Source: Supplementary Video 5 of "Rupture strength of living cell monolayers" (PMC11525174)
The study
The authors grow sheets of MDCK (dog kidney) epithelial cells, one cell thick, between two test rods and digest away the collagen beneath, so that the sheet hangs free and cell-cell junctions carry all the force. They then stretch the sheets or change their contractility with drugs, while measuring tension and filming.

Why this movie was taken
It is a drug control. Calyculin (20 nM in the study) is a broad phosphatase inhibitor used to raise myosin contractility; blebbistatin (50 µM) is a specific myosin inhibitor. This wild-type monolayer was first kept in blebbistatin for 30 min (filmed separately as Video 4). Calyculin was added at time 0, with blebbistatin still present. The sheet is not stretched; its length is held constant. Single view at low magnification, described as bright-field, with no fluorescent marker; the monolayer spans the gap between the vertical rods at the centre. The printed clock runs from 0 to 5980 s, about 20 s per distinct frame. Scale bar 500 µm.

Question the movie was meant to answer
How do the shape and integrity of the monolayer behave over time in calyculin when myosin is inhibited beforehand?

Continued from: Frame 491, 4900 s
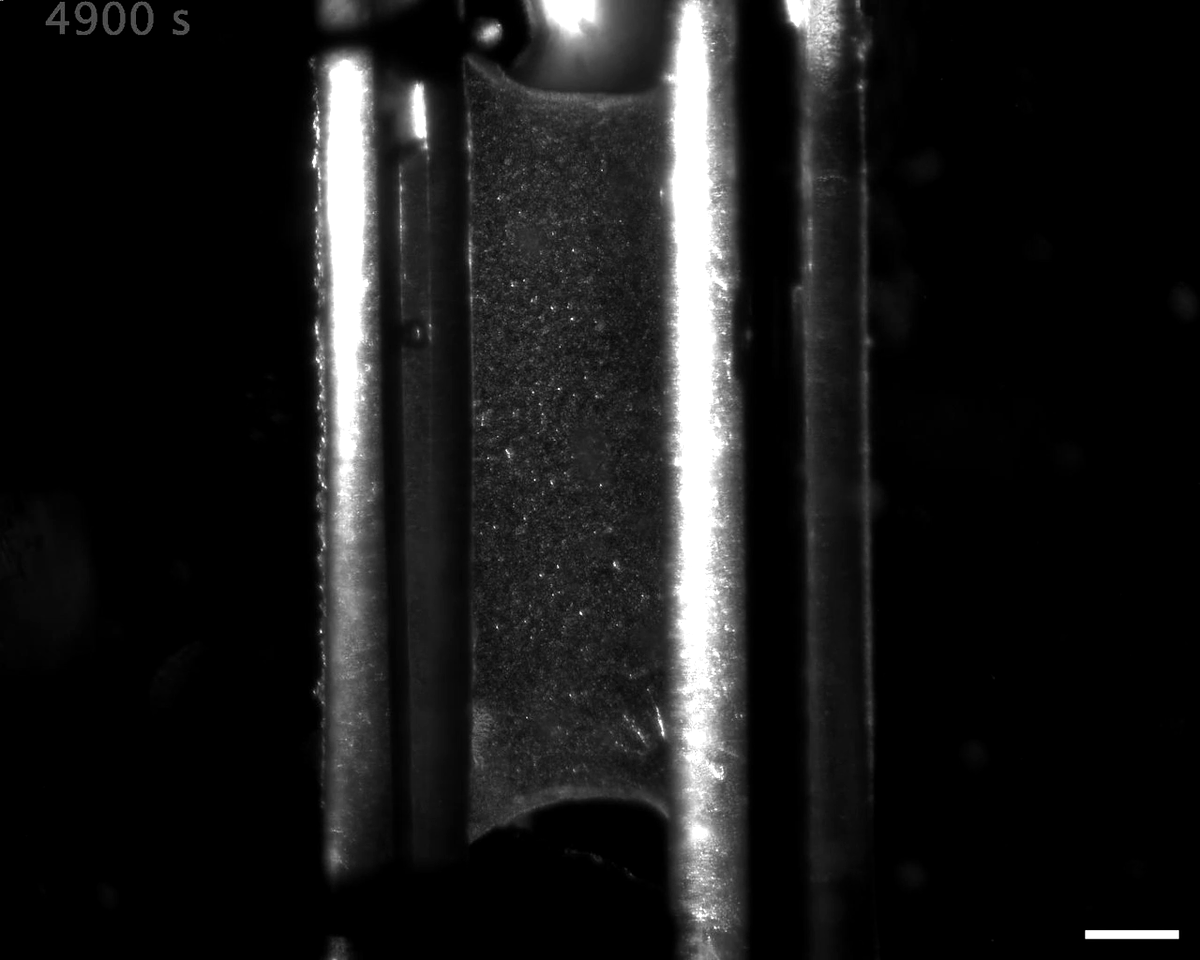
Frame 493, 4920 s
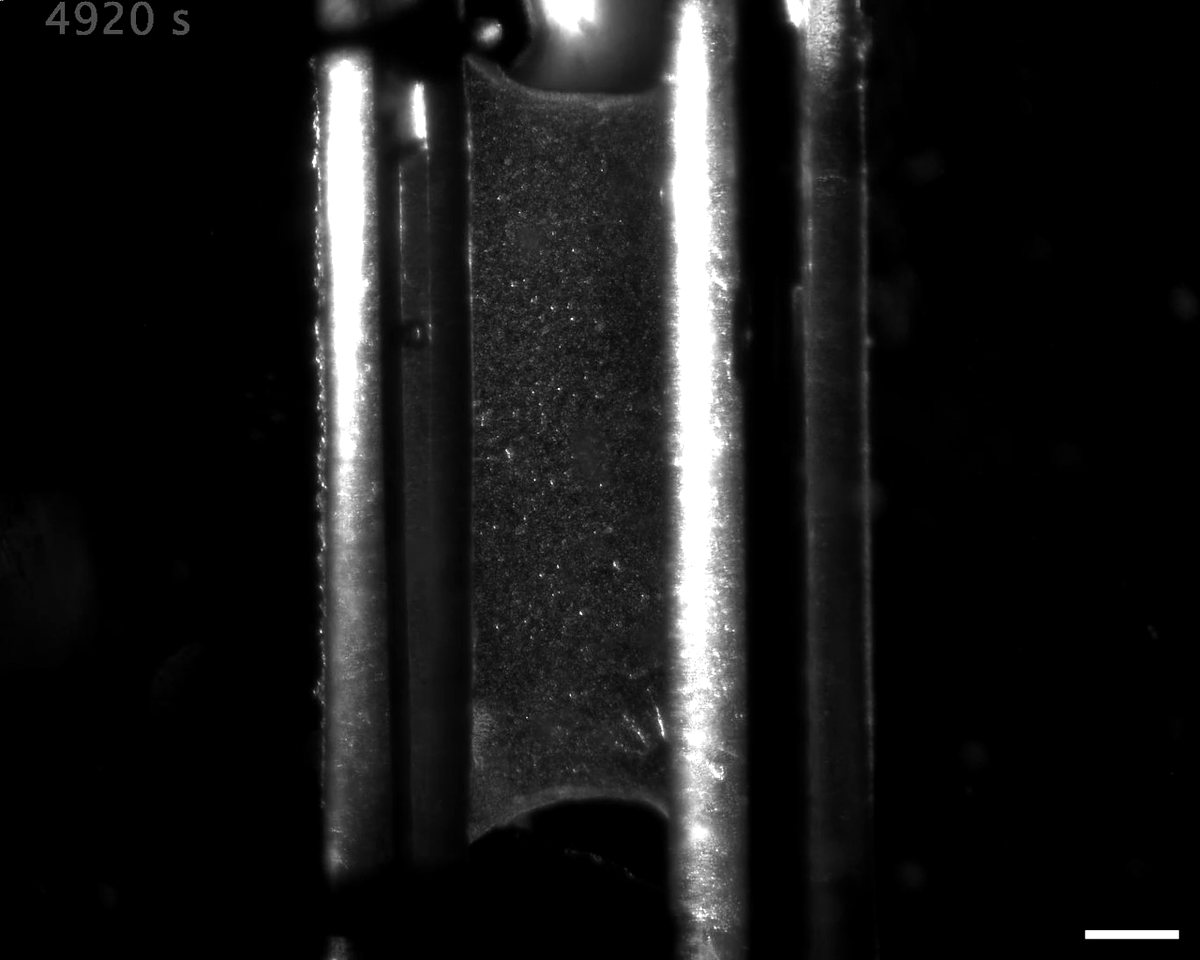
The monolayer does not visibly change over these 20 s, at 82 minutes of calyculin: its cells stay joined to each other and to both rods, the scattering spots keep their spacing, and the free edges, possible wrinkles and oblique streaks stay as they were. As with the previous interval, this excludes only a sudden tear or recoil, not slow drug action.

The corners where each free edge meets a rod also hold. In a sheet clamped like this, stress usually concentrates at such corners, so cells there would be likely to peel or part early if contraction rose or adhesion failed. Their steady attachment fits a sheet carrying little load while blebbistatin limits myosin, but does not show how much force those junctions could withstand.

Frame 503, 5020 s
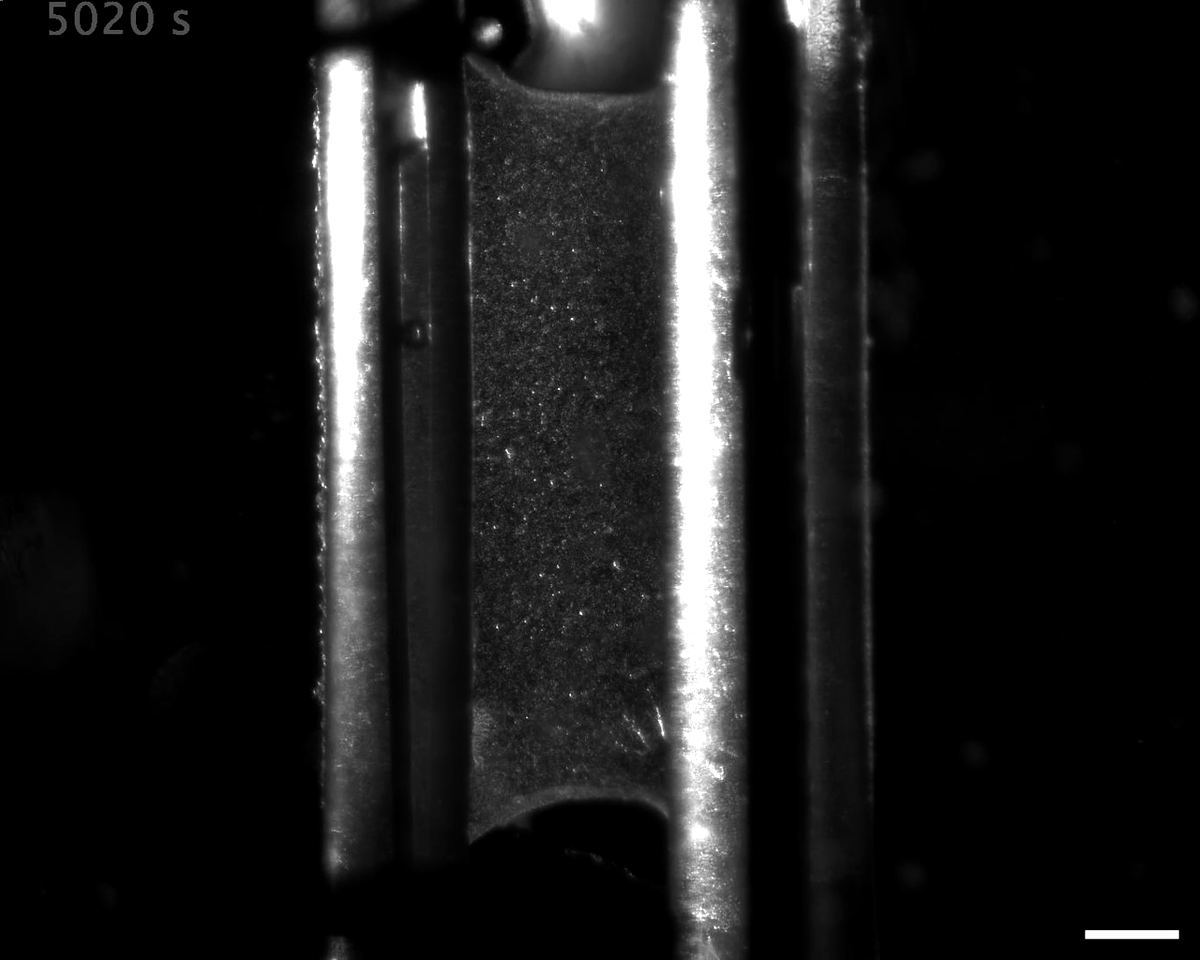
The monolayer does not visibly change over these 100 s, at nearly 84 minutes of calyculin. Its cells stay joined to each other and to both rods, both free edges keep their curve, and the scattering spots, oblique streaks and ribbed patch stay in place. The interval excludes a sudden tear or a brief collective contraction, but is too short to reveal slow creep.

Quiet could also follow if the cells had lost the ability to contract for another reason, such as failing ATP supply after long drug exposure. Dying epithelial cells often round up, bleb or detach, and no widespread change of that kind appears here, so blocked myosin remains the simpler reading. Viability is not measured, however, and early decline in single cells would be missed at this magnification.

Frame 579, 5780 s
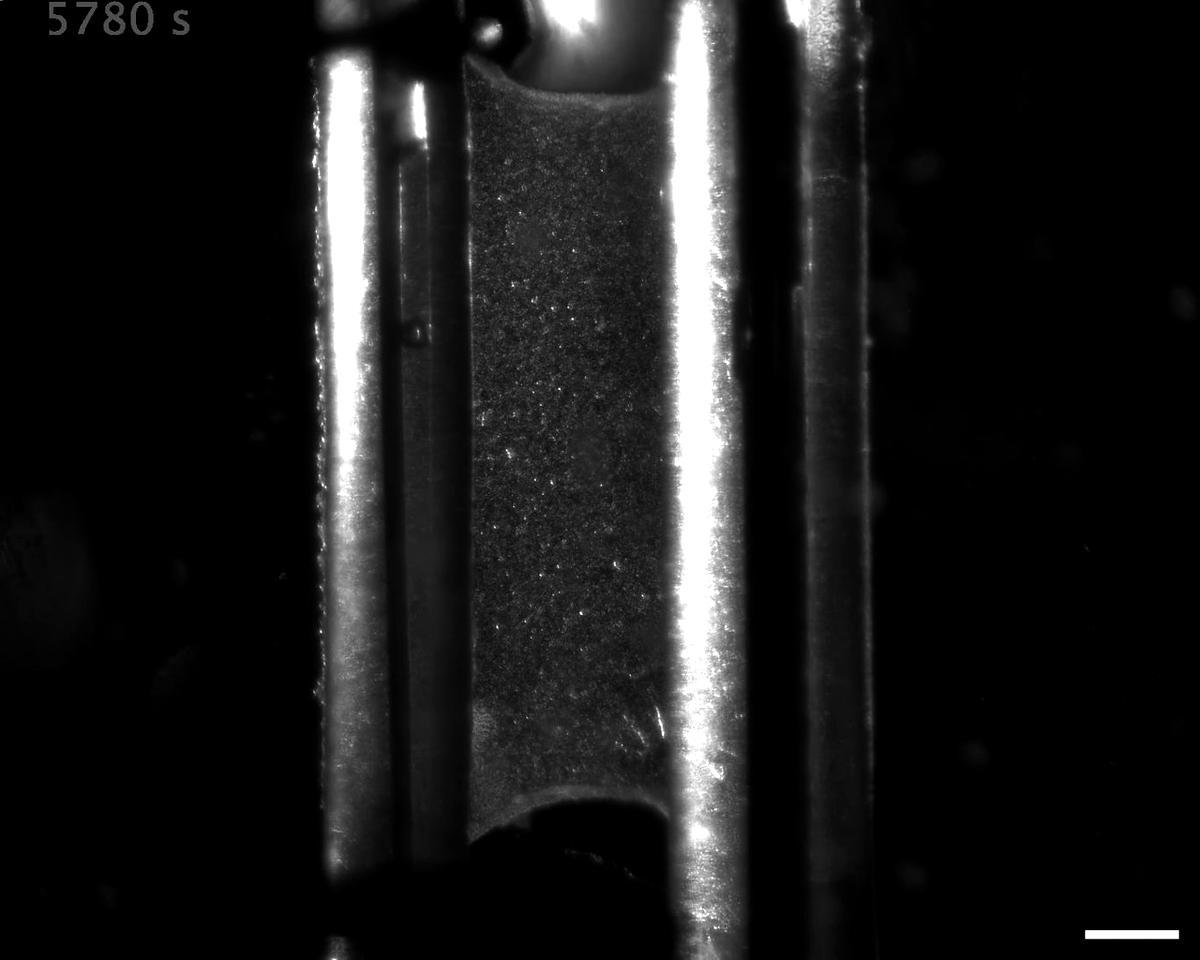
The monolayer remains cohesive and does not contract as a whole through 96 minutes of calyculin. Over nearly 13 more minutes the free edge near the oblique streaks stays put, while the opposite edge slips back inward by about 2 to 3 µm, far less than a cell width. The scattering spots keep their neighbours, and the cells stay joined to each other and to both rods. The oblique streaks persist, but the bright loop at the end of the ribbed patch fades. If it was a wrinkle, the tissue there has flattened a little; a small tilt of the sheet could also explain it.

This long survival is informative because adhesive bonds can fail after a delay under steady load. Cadherin and other linkages unbind and rebind continually, and beyond moderate force, more pull usually makes unbinding win, so a loaded junction may hold for a while before it opens and passes its load to its neighbours. In the study's film of calyculin alone, holes opened and spread near one rod from about 87 minutes. No such opening appears here. Most simply, blebbistatin keeps the load on each bond low enough for repair to keep pace, even if calyculin has altered junctional phosphorylation. Neither load nor bond turnover is measured.

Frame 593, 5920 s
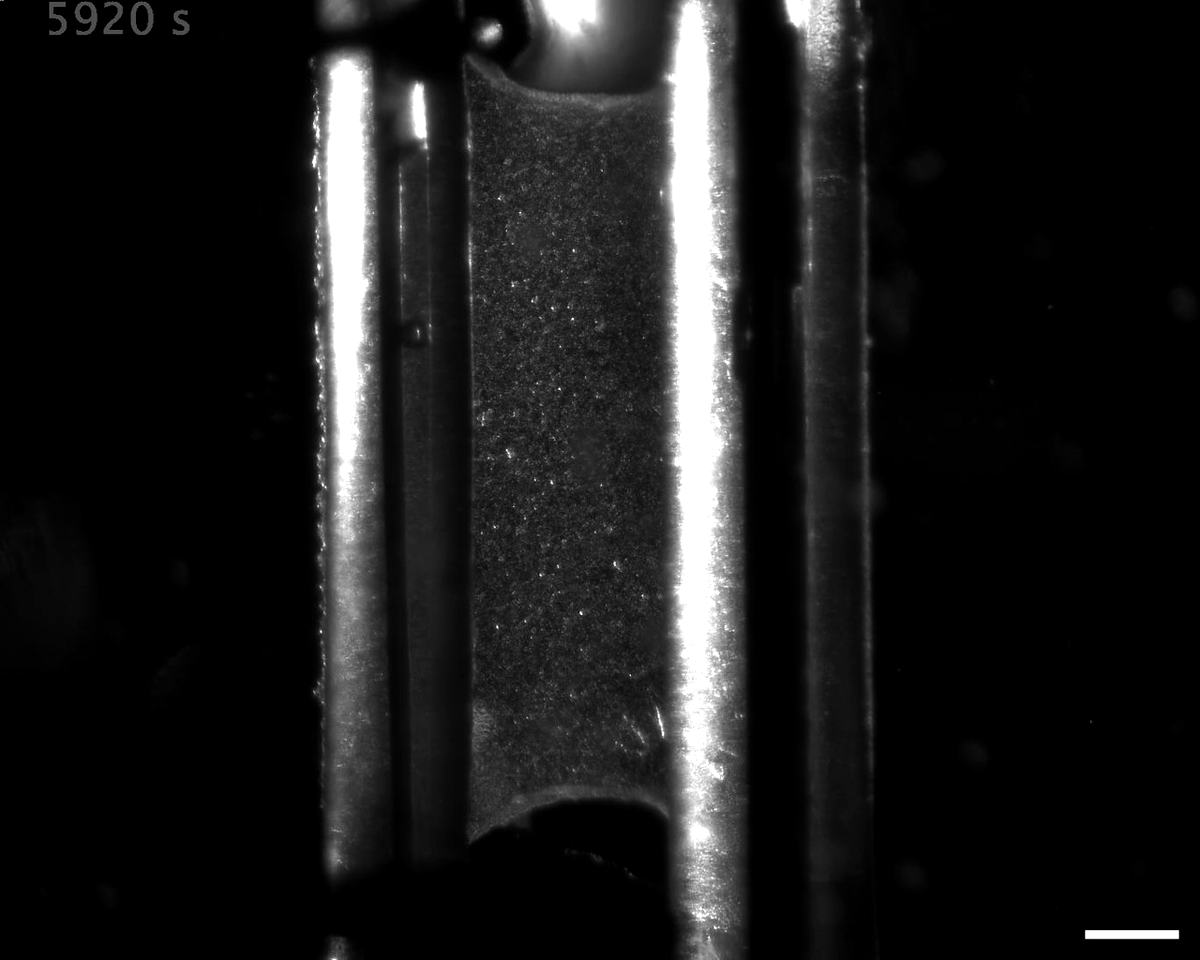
The monolayer does not visibly change over these 140 s, at nearly 99 minutes of calyculin: its cells stay joined to each other and to both rods, and the free edges, scattering spots, oblique streaks and ribbed patch all keep their places. The interval excludes a late tear or brief contraction, but is too short to show slow creep.

The sheet has now spent more than two hours in blebbistatin, so its persistence also bears on the junctions themselves. In other work, tension opens α-catenin, which recruits vinculin and reinforces the link from cadherin to actin. In resting MDCK monolayers, however, vinculin at cell contacts was unchanged after an hour in either 50 µM blebbistatin or 10 nM calyculin; only wound-edge recruitment needed myosin (PMC3215179). Junctions here may therefore keep their basal vinculin while losing any part that tension had added. Another study found more gaps at contacts of MDCK islands in 50 µM blebbistatin (PMC13370384), so breaks too small for this view are possible. What adhesion remains is enough to keep this unstretched sheet whole, but whether it would withstand a strong pull is untested.

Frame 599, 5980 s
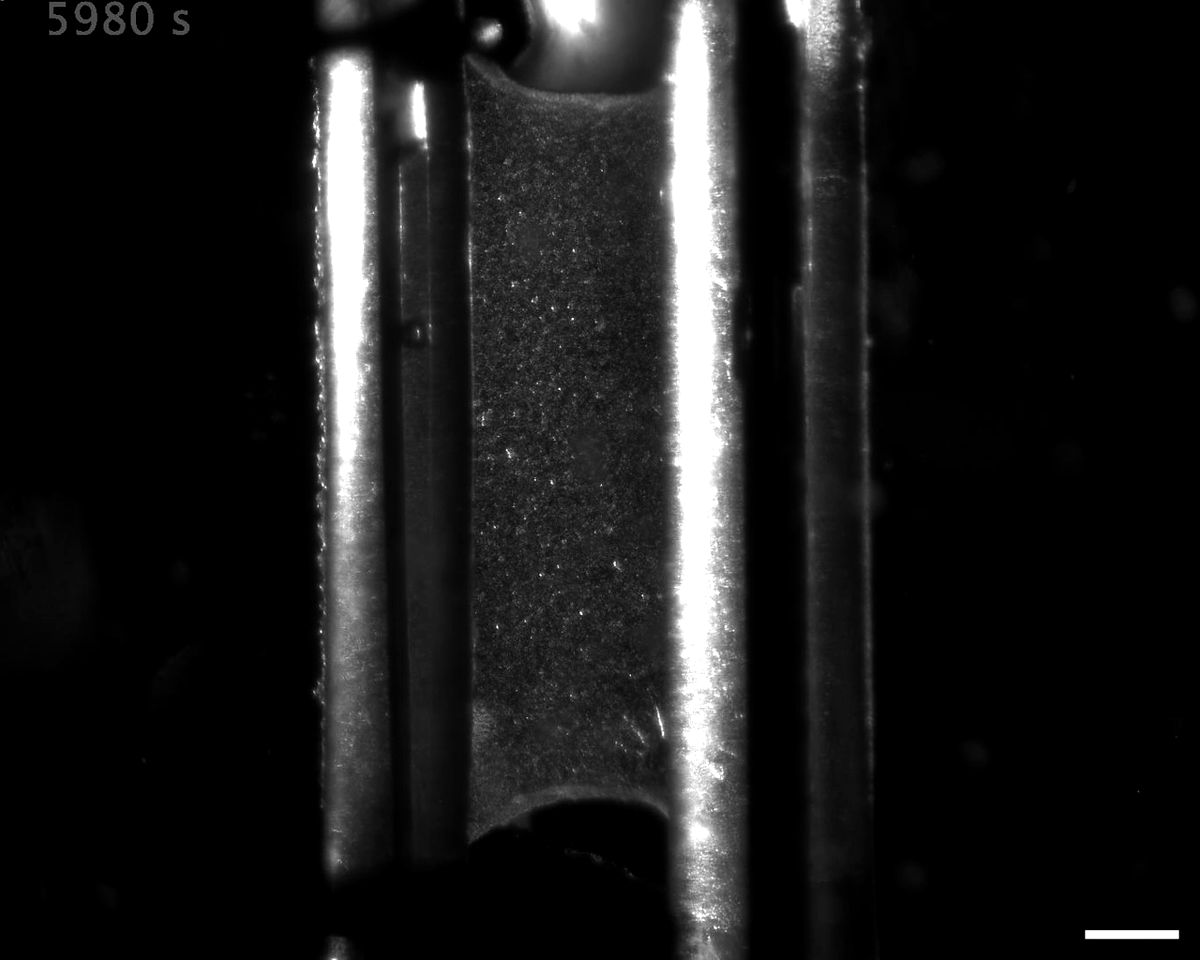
The monolayer does not visibly change in the final minute, and at nearly 100 minutes of calyculin it is still whole. Its cells remain joined to each other and to both rods, both free edges keep their inward curve, and the scattering spots, oblique streaks and ribbed patch hold their places.

Over the whole recording, then, the sheet shows neither collective contraction nor visible rupture. Its clearest shape change was a slow outward relaxation: each free edge moved out by about 40 µm, three or four cell widths, mostly in the first 40 minutes, and the edge opposite the oblique streaks later came back by about 6 µm. Because blebbistatin stops the motor without stopping phosphorylation, myosin light chains were probably phosphorylated yet produced little pull. Calyculin's other phosphatase targets, including any in junctions or keratin, were not enough to break this unstretched sheet within that time. In the study's film of calyculin alone, the sheet bowed inward from about 55 minutes and tore open at about 87. That contrast points to myosin force as the cause of the rupture, although it compares one sheet with one other. Later failure, or failure under stretch, remains possible.

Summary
The MDCK sheet has no substrate, so cadherin and desmosomal junctions must pass force from cell to cell between the rods. Calyculin keeps myosin light chains phosphorylated, which normally raises contractility, while blebbistatin stops the motor from turning that phosphorylation into pull. Here the cells stayed joined and attached to both rods from 0 to 5980 s, with no collective contraction, hole or edge tear. Both free edges instead moved outward, by about 26 and 34 µm by 1580 s and 35 and 42 µm by 2460 s, slowing until they stopped near 4000 s at about 40 µm, three or four cell widths. Cells throughout the sheet shared this, lengthening by nearly 2% along the rods. In the study's film of the pretreatment, the same sheet was already relaxing outward in blebbistatin alone, so this probably continues as residual myosin tension falls and cells yield through actin and junction turnover. Later the edge opposite the oblique streaks came back by about 6 µm, while the other hardly moved. Near one rod, oblique streaks became longer and more numerous up to about 2000 s, then persisted. Prominent scattering spots kept their neighbours, so the cells rearranged little. Phosphorylation, tension and viability were not measured.

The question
With myosin inhibited beforehand, the monolayer kept its integrity and almost all its shape for nearly 100 min in calyculin. The movie answers this descriptive question clearly at tissue scale: the sheet is unbroken throughout, and its free edges lie farther out, not in, from the first minutes onward. The study's film of calyculin alone gives the contrast: after a small early inward movement of one edge that recovered, that sheet bowed steadily inward from about 55 min, by roughly 70 and 120 µm, lost a corner, and opened holes near one rod at about 87 min. The absence of both here supports a need for myosin activity. Only the quiet after about 55 min discriminates strongly, and the comparison is one sheet with one other of different shape. Small junctional gaps would be missed; in MDCK islands, 50 µM blebbistatin itself increased such gaps (PMC13370384). Without stretch, weakened adhesion could also remain hidden under low load.

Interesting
The outward relaxation decelerates and stops after about an hour, then partly reverses at one edge. The early part continues the blebbistatin pretreatment; the slowing and small reversal could be a viscoelastic balance being reached, slight residual contractility, or a calyculin effect on actin or keratin. I am confident of the movement, but not of its cause. Tracking the edges in blebbistatin alone for the same time, while measuring tension, would separate these.

Near one free edge, oblique streaks multiply as the sheet relaxes, and a bright patch beside the other rod looks finely ribbed from about 760 s, growing a bright loop between 3240 and 4800 s that then fades. These could be wrinkles in locally slack tissue; a change in focus or tilt could mimic them. Confidence is low to moderate. Confocal or side-view imaging of a membrane marker, then a small stretch to see whether they flatten, would test it.

In the half of the sheet away from the streaks, cells also drift by up to about 20 µm toward the rod that bears the streaks, while the rods stay still. The tissue may be softening unevenly across the gap, or tilting out of plane. Confidence is moderate for the movement and low for its meaning. Tracking labelled cells in three dimensions would test this.

